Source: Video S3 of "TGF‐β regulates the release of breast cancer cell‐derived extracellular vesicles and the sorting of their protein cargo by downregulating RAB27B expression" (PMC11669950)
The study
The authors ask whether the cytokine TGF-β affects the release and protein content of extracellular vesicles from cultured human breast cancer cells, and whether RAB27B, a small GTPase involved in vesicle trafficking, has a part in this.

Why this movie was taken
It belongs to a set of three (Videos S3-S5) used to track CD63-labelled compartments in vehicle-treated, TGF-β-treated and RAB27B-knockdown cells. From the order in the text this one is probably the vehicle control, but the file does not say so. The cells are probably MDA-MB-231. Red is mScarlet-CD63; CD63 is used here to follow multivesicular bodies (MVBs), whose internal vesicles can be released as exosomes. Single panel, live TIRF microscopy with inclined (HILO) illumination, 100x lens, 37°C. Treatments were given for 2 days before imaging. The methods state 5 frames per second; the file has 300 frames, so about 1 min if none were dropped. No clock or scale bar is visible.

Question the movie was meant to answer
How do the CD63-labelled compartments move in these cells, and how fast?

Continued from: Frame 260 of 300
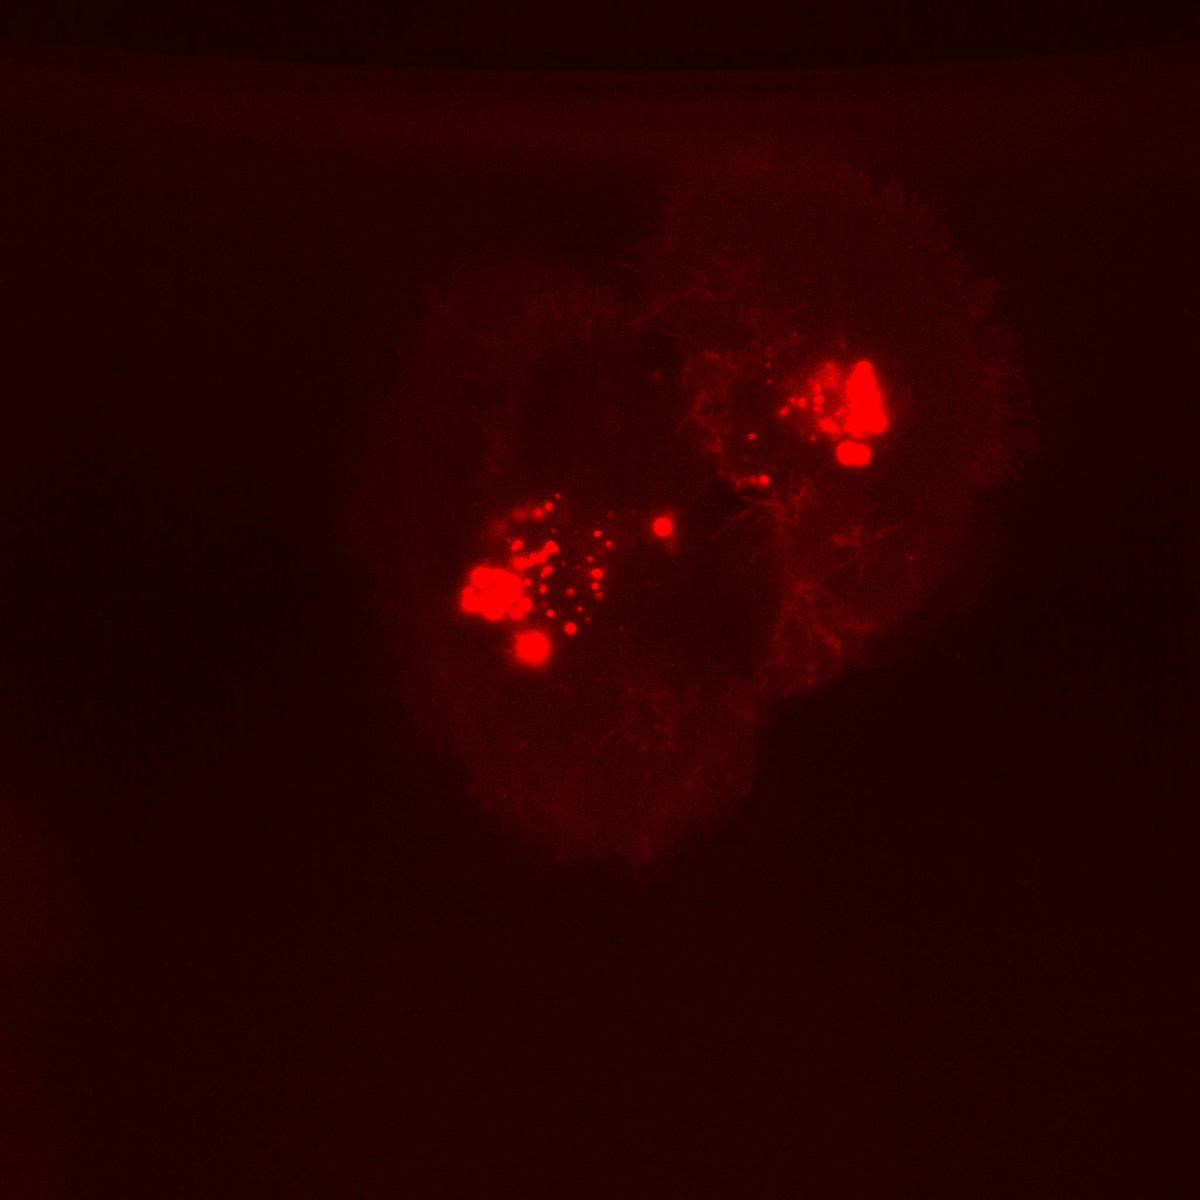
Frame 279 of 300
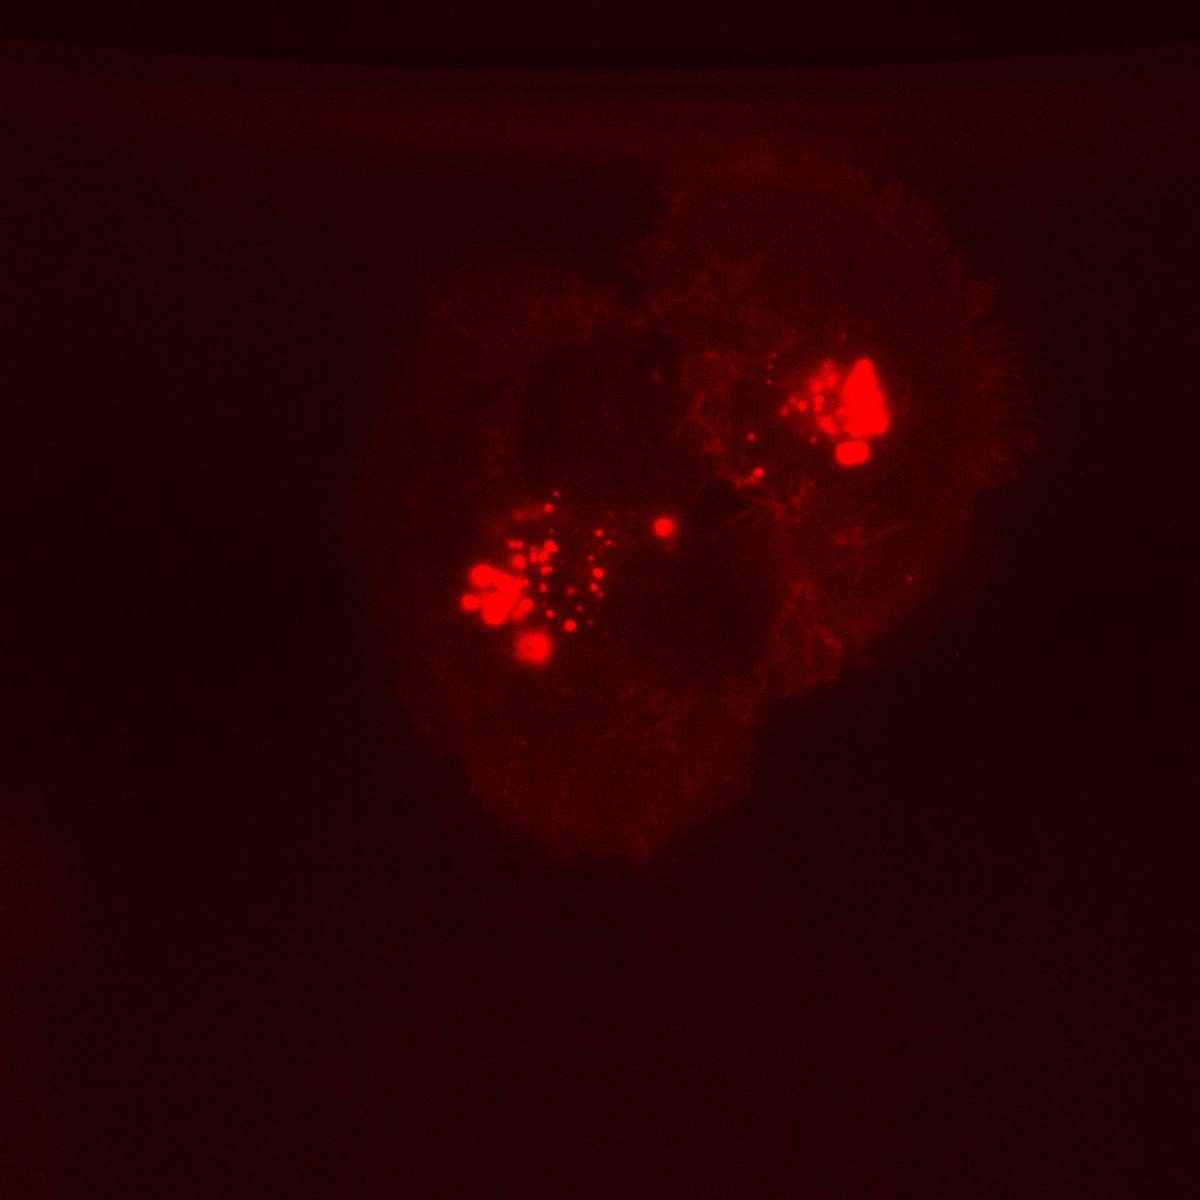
The lower cell's late endosomes loosen over roughly 4 s, and the cluster shows itself as several separate organelles. The band above it splits back into CD63 beads by mid-interval, supporting reversible tethering over fusion. The cluster's lowest lobe pushes outward while gaps open beside it, so some organelles probably do move, whether pulled by motors or pushed by neighbours. The last moment exaggerates this, because the lower cell, including its diffuse CD63, dims sharply in that single frame while the upper cell does not.

The same dip makes the largest compartment look smaller, but its dimmer side also shows at other times in the interval. CD63 is therefore probably uneven across it, as expected if it is a group of packed endosomes or one with a poorly labelled region.

In the upper cell, the faint carrier that ran outward advances about three more diameters and then pauses near the margin. Near the cell contact, the brighter member of a close pair swings slightly toward the upper cell's interior, while its faint partner stays beside it, so neither fusion nor departure is needed. The two-lobed group keeps its gap, and no release is evident.

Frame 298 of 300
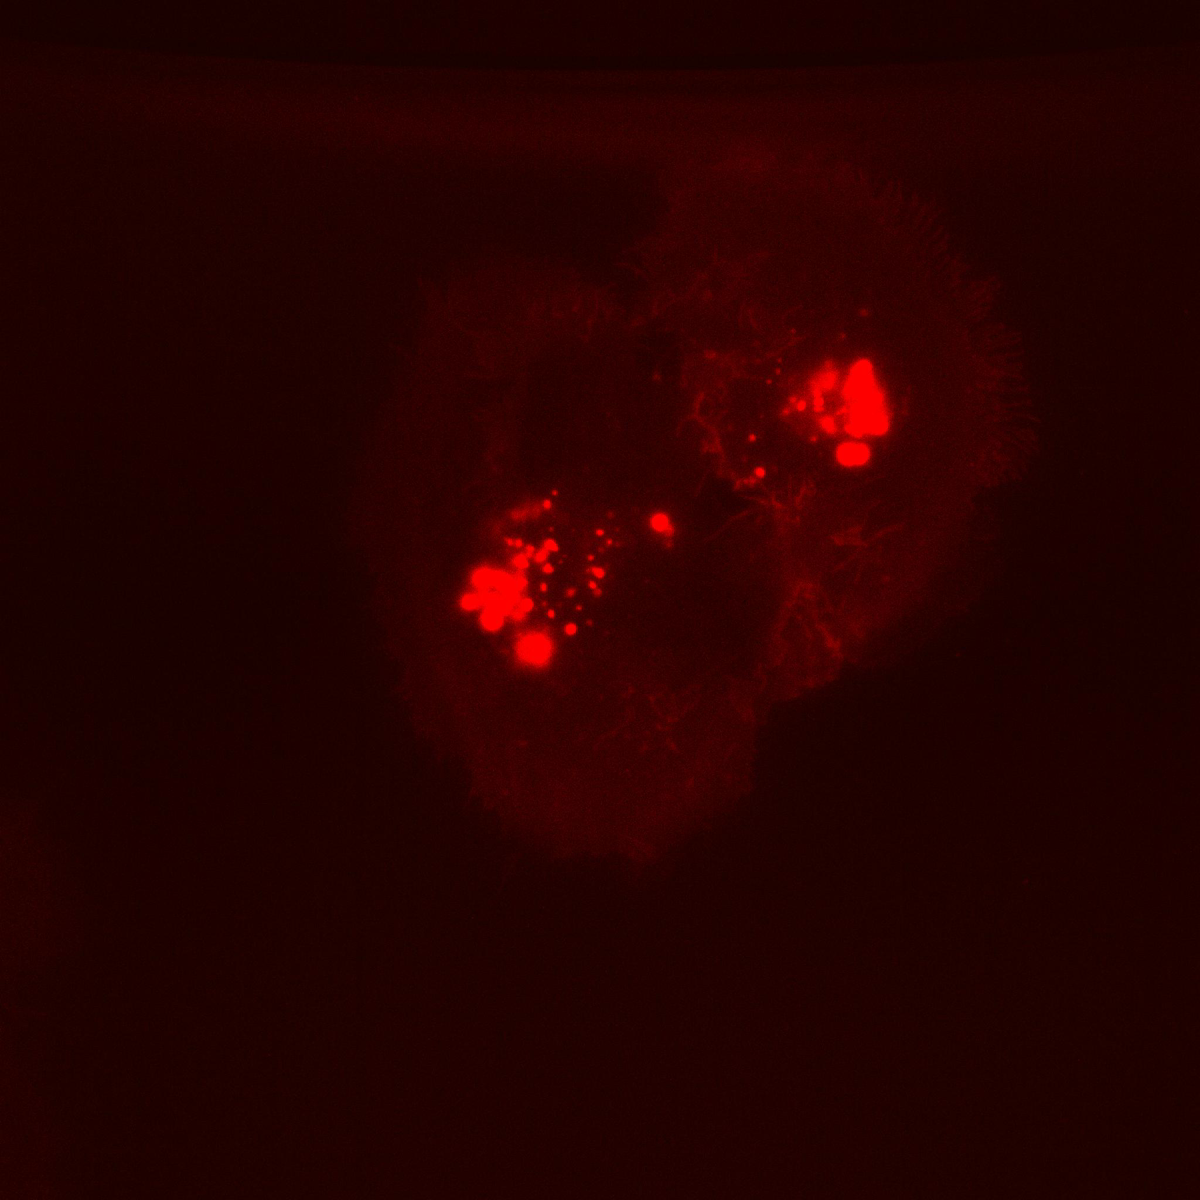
The lower cell's clustered endosomes keep rearranging over nearly 4 s, while in the upper cell the faint outlying carrier reverses. After its pause it moves back about four diameters in under 1 s, then travels sideways and inward, blurring and becoming sharp again before the end. Reversal fits a switch between opposing motors, and the blur shows that carriers also change depth as they travel.

In the lower cell's cluster, the lowest lobe extends slightly farther outward and is set off by a narrower neck, which supports real local movement by motors or pushing neighbours. The cleft below the upper lobe looks filled at the end mainly because the cell is brighter at that moment. The largest compartment keeps a dimmer side through most of the interval, so uneven CD63 within it remains likely.

Beside the isolated compartment, a smaller CD63 body reappears by mid-interval and shifts toward its lower flank. That makes the fusion suggested earlier less likely than overlap in depth, although a new arrival or a bud is possible. The upper cell's two-lobed group still keeps its gap.

Over the minute, the bright compartments mostly stay confined, while small faint ones run and pause in both cells. Without a scale bar, exact speeds remain unknown. No release is evident in this interval.

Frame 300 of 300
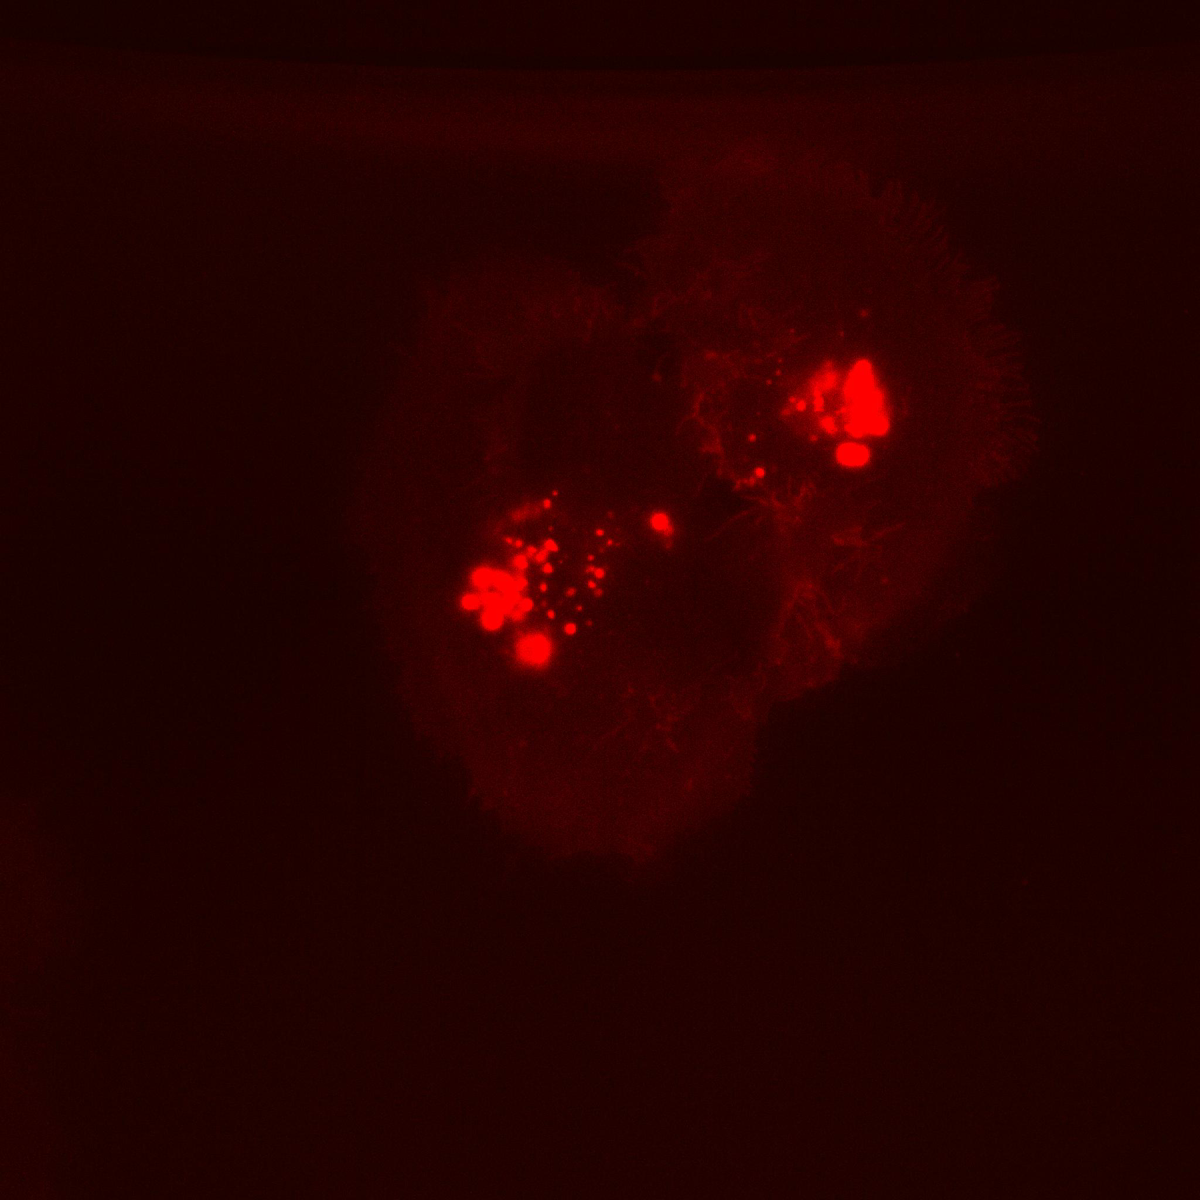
The late endosomes barely travel over these last 0.4 s, as expected for organelles held by tethering, crowding or balanced motors. In the lower cell, clefts between the cluster's outer lobes look sharper, the CD63 beads above it look farther apart and the largest compartment looks slightly smaller. These changes come with a small drop in brightness across the cluster, so they do not show organelles moving or membranes separating. The clefts and beads do confirm that much of this mass is still a group of separate organelles.

The scattered compartments keep their places. The isolated compartment keeps its small neighbour, and the upper cell's two-lobed group keeps its gap from the cluster. The faint carrier that had reversed in the upper cell is still visible and moves by no more than a fraction of its diameter, so it has paused again. No release is evident, and the interval is too short to test for long runs among the slower organelles.

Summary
Two breast cancer cells keep most of their mScarlet-CD63 in late endosomes, the pool that includes MVBs, packed into one dense cluster per cell with smaller compartments scattered beside it. These bright organelles change neighbours more than they travel, while small, faint carriers in the outer cytoplasm run and pause. Other cells show a similar split between a fairly immobile perinuclear population and a mobile peripheral one [PMC9845747].

In the lower cell, the cluster's central gap filled within about 4 s. The cluster then lobed, rounded up by about 29 s and loosened again. A large round compartment, separate at 21 s, was pressed against it by about 41 s and still formed a distinct lobe at 60 s. Small compartments above chained together by 41 s, banded by 52 s and stood apart again afterwards, which favours reversible tethering over fusion. The largest compartment stayed near its starting place. In the upper cell, a two-lobed group separated from the cluster by about 14 s and pivoted without rejoining it.

At about 31 s a small lone compartment in the lower cell ran about four diameters, then turned abruptly into a wide, stationary patch that faded over about 5 s. This could be fusion with the plasma membrane, but a change in depth is not excluded, so release remains unproven.

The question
The movie answers the question partly. Most CD63 compartments jostle in place: of about 70 that could be followed for at least 30 s, half ended within about one diameter of their start. Others made directed runs of roughly four to ten diameters, inward (2–6 s, 21–25 s, 40–43 s) and outward (13–14 s, 46–52 s), with pauses and, near 56 s, a reversal. These runs went at about two to seven diameters per second, which suggests intermittent transport by microtubule motors in both directions.

Exact speeds in micrometres per second cannot be given without a scale bar, and the timing depends on the stated frame rate. Because a light microscope cannot show a spot narrower than about 0.2 µm, the fastest runs probably exceeded 1 µm per second. Saturation and crowding limit tracking in the clusters, and brief brightness changes in the lower cell (the strongest at frame 279) mimic loosening and packing. One movie also cannot show an effect of TGF-β or RAB27B.

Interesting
1. The lone compartment's sharp signal became a patch nearly twice as wide within about 0.2 s (frames 157–158), with neighbours still sharp, and was gone by frame 188. Confidence in the spread is high, in fusion low to moderate. MVB fusion seen with CD63-pHluorin in HeLa cells leaves a much longer signal, about 107 s on average [PMC5839777]. Imaging CD63 with a pH-sensitive tag beside mScarlet would test it.

2. In both cells, the scattered compartments lie mainly on the side of the cluster facing the other cell. This could reflect polarity toward the contact, or simply where the nucleus leaves room. Confidence is low, with one pair. Imaging the microtubules, centrosome and nucleus in many pairs and single cells would test it.

3. The isolated compartment in the lower cell has a bright touching neighbour at the start, only a faint one at 21 s, a clear one from about 25 s, none resolved at 52 s, and one again at 60 s. A faint carrier also ran up to it at about 40 s. Brief contact or partial fusion is possible, but so is overlap in depth or different partners. Confidence is moderate for repeated contact, low for fusion. Fast 3D imaging with a photoactivatable CD63 or a lumenal dye would show whether contents pass.

4. A weak, branching CD63 signal near the contact persists and changes pattern, with a star-like array distinct by 52 s. It could be surface protrusions or membrane folds, or tubular endosomes. I am fairly sure of the pattern, unsure of its identity. A membrane dye, actin label and surface-only CD63 staining would separate these.

